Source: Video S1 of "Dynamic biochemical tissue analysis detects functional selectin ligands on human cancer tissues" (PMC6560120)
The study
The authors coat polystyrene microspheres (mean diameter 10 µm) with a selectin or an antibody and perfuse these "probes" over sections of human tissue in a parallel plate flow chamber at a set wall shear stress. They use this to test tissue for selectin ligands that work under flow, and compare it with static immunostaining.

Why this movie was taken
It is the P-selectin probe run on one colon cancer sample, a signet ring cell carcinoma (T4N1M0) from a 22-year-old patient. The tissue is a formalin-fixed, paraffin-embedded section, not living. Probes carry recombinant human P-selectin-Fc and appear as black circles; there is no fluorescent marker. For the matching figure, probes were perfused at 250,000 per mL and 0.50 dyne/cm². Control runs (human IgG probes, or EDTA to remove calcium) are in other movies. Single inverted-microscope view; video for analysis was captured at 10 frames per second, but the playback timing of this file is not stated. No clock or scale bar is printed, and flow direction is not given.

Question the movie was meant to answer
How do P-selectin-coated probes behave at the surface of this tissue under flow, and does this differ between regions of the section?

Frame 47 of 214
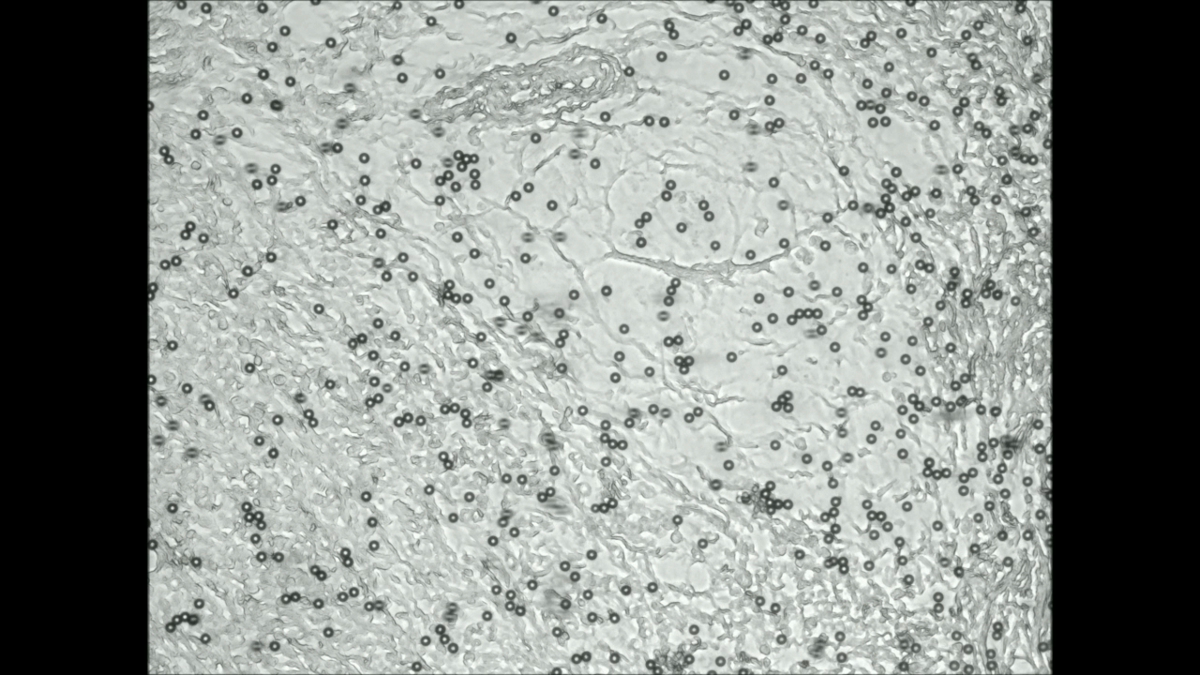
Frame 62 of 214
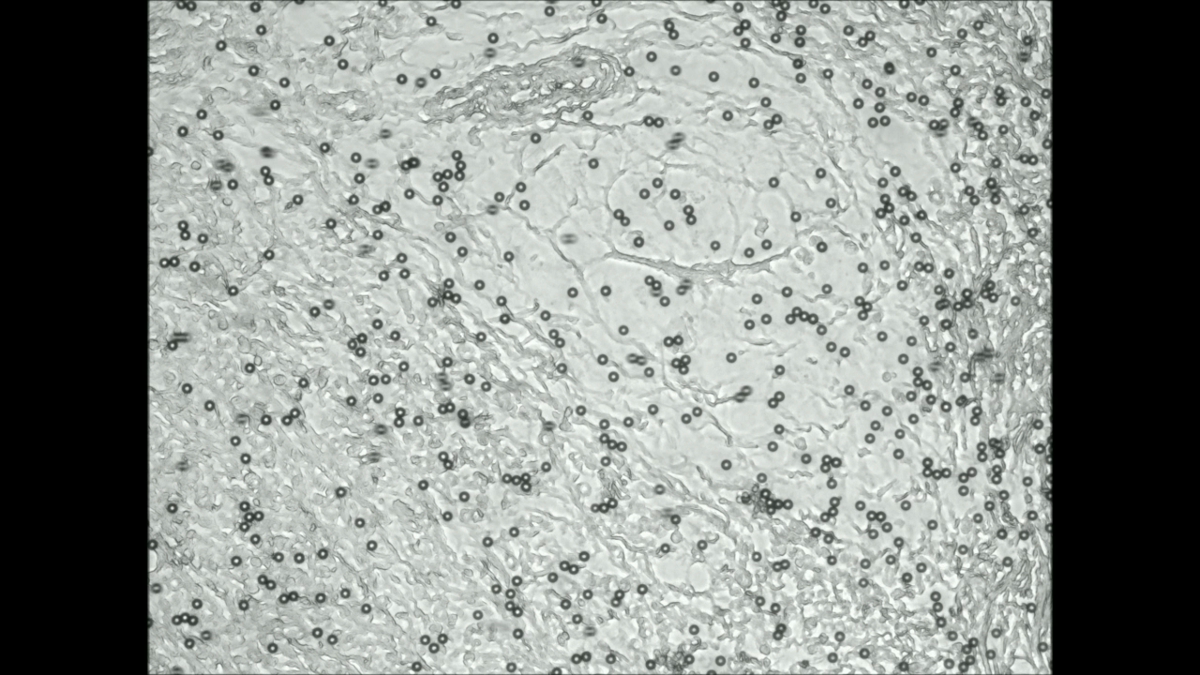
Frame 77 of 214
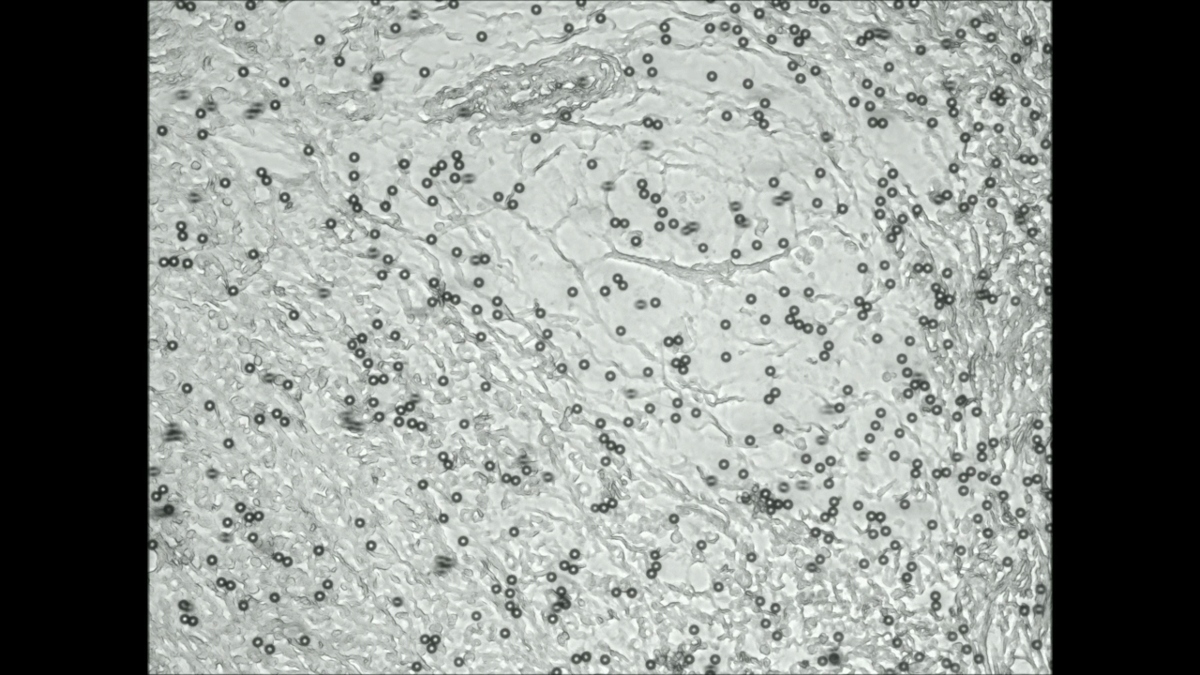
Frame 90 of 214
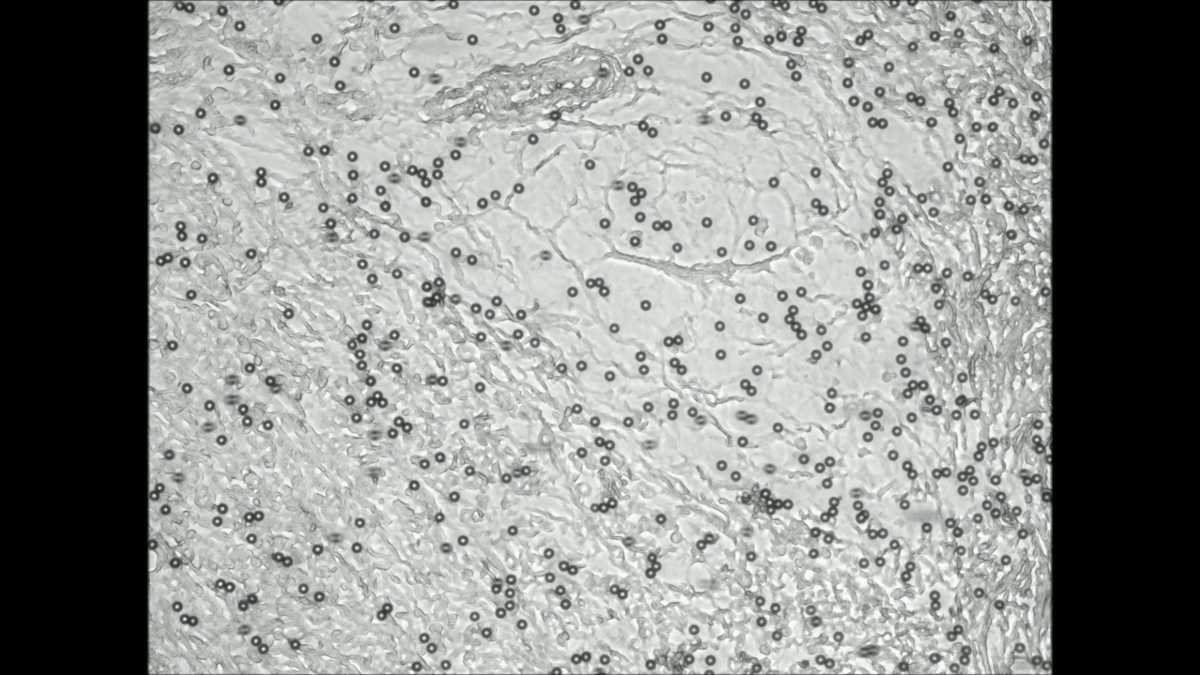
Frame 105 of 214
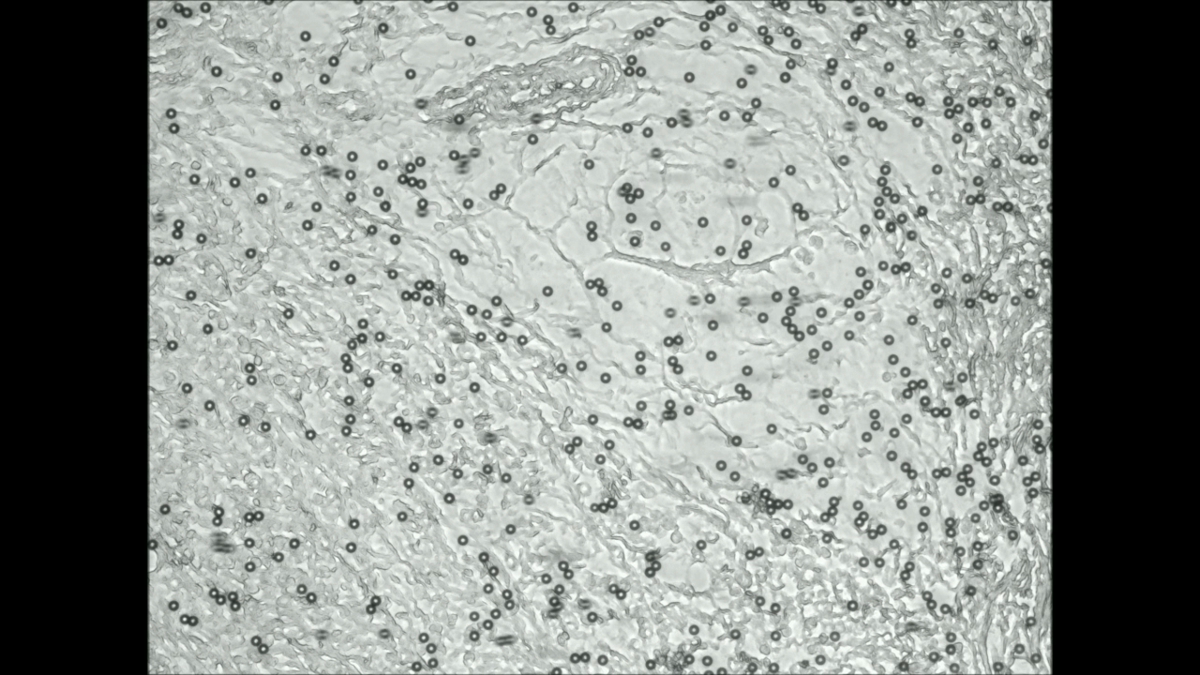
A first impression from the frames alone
Successive rolling probes appear to pause at the same spot on the tissue. Three different probes arrive along nearly the same line and seem to stop within a fraction of a probe diameter of one place: one at about frames 47-55, a second at about 77-85 and a third at about 206-213. The first two then step on by about a diameter. The notes leave patchy ligand and unequal probe coating unresolved as explanations of uneven rolling. A pause that recurs at a tissue position, whichever probe arrives, points to the tissue (local ligand or relief) rather than the bead coating. The site borders a visible septum, so relief is a real rival. The third visit overlaps the suspected fall in flow and counts for less. Identities were followed by eye between sampled frames.

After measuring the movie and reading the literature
Rolling beads tend to pause at shared spots
In one film of a colon cancer section, P-selectin-coated beads that crossed a point where another bead had stopped lingered there on average 1.4 times longer than nearby, so a modest part of the stop-and-go motion is set by the tissue, though whether by sticky molecules or by surface bumps was not tested.

The cause of the shared pauses is untested: there is no height map, no stain of this section and no usable control rolling at these points. What can be tested is whether different beads stop at the same tissue point.

At the named spot they do, 3 of 3. Three separate tracks stop at x=782.6, 782.7 and 780.7 px, within 1 px vertically, in about frames 47-57, 77-88 and 206-213. The last is cut off by the end of the file. The spot is not special: dwell there is moderate for each bead and a triple coincidence is within chance (p=0.27). The three dwell profiles do agree along the line (p=0.02).

Across the field, 166 isolated passes by 81 bead pairs give a mean dwell 1.42 times higher around another bead's pause than elsewhere (pair-bootstrap CI 1.14-1.76). The excess is local: it falls to 1.01 when the second bead passes 3-6 px to the side, and stays at or below 1.01 further out. Simulated beads over the real background give 0.99. It remains without the three named beads and in both time orders.

The effect is uneven. Only 92 of 166 passes, 48 of 81 pairs (Wilcoxon p=0.067) and 38 of 72 regions are positive; a subset of long shared stops carries the mean. A second P-selectin movie gives 1.45, but 10 of 19 pairs (p=0.57). The other four movies could not test it. I therefore hold a tissue-fixed share of pausing at about 85% for this movie and do not extend it to other tissue.

Ligand patches are favoured over relief, not shown. The recurrence is no weaker in smooth tissue, pauses do not favour visible edges, and control probes over the same tissue field show no intermediate stops. Against this, beads on one line share lateral wobble, which relief would also produce; controls may travel higher; and the EDTA and IgG file labels conflict.

The source figures that show this tissue (2, 4, 7) and Fig 3 report adhesion counts, staining overlap and pause times, not bead-to-bead recurrence (text 12, 32; supplement 19, 33). The nearest paper, PMC5345883, already maps rolling velocity by position from twenty L-selectin beads and reads it as localised ligand. What is left as new is a finer bead-against-bead test of that idea, with modest support from one movie.

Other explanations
(a) Tissue relief acting together with adhesion, about 30%. For: the site borders a septum; lateral paths shared. Against: no excess at visible texture. Relief alone is made less likely by the controls: 756 and 845 sharp transient detections of 1-2 frames, one of 3-4 frames in each movie, none intermediate. But controls may travel higher, the listings disagree on which file is IgG and which EDTA, and no control probe was seen resting on the named spot only because few came near it (single-frame visits within 12 px: 1 and 3).
(b) Patchy bead coating, about 3% as the cause of the recurrence; it may still explain much of the remaining pausing.
(c) Common flow fluctuation, about 2%: compared passes are at least 15 frames apart, and sideways controls show none.
(d) Tracking, block or pixel-locking artefact, about 4%: pause x shows no 1, 8 or 16 px periodicity; simulated stick-slip beads over the real background give 0.99, CI 0.79-1.27, 60 passes.
(e) Queueing behind other beads, about 3%: isolated passes only.
(f) Chance, given the weak pair-level rank test, about 8%.
(g) Material left by the first bead: not excluded. Earlier visitors show the same excess (1.44) as later ones (1.38), which argues against it.

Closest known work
PMC5345883 (opened) is nearest: the same group's L-selectin study tracks microspheres on colon cancer tissue and draws a contour map of rolling velocity on signet ring tissue from twenty microspheres, read as localised ligand activity. Same: rolling depends on tissue position, attributed to ligand. Left as new: a bead-against-bead test with a chance level and a sideways control, at about 1-3 µm, for P-selectin.
PMC6560120 (source, opened): regional pause times, no bead-to-bead recurrence.
PMC5349612 (opened): patchy adhesion on the surface of rolling HL-60 cells, the opposite cause; about 10% of beads showed periodic patterns.
PMC3110418 (not opened, listing): cell trajectories on patterned receptors.
PMC2787012 (not opened, listing): simulated motion of coated microspheres.

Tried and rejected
Rejected: stage drift; one bead counted three times; static feature taken for a bead; pixel or block locking and background bias; flow pulses and broad regional slowing (sideways controls); neighbour collision; the named site as uniquely sticky.
Came out against or weak: triple coincidence p=0.27; pair 133-197 p=0.09; pair-level Wilcoxon p=0.067 and 48 of 81 pairs; 38 of 72 regions; 15-50 frame interval 1.17; second movie 10 of 19 pairs, p=0.57.
Uninformative: constant-speed simulation (2 passes); HECA-452 and adenocarcinoma, no passes.

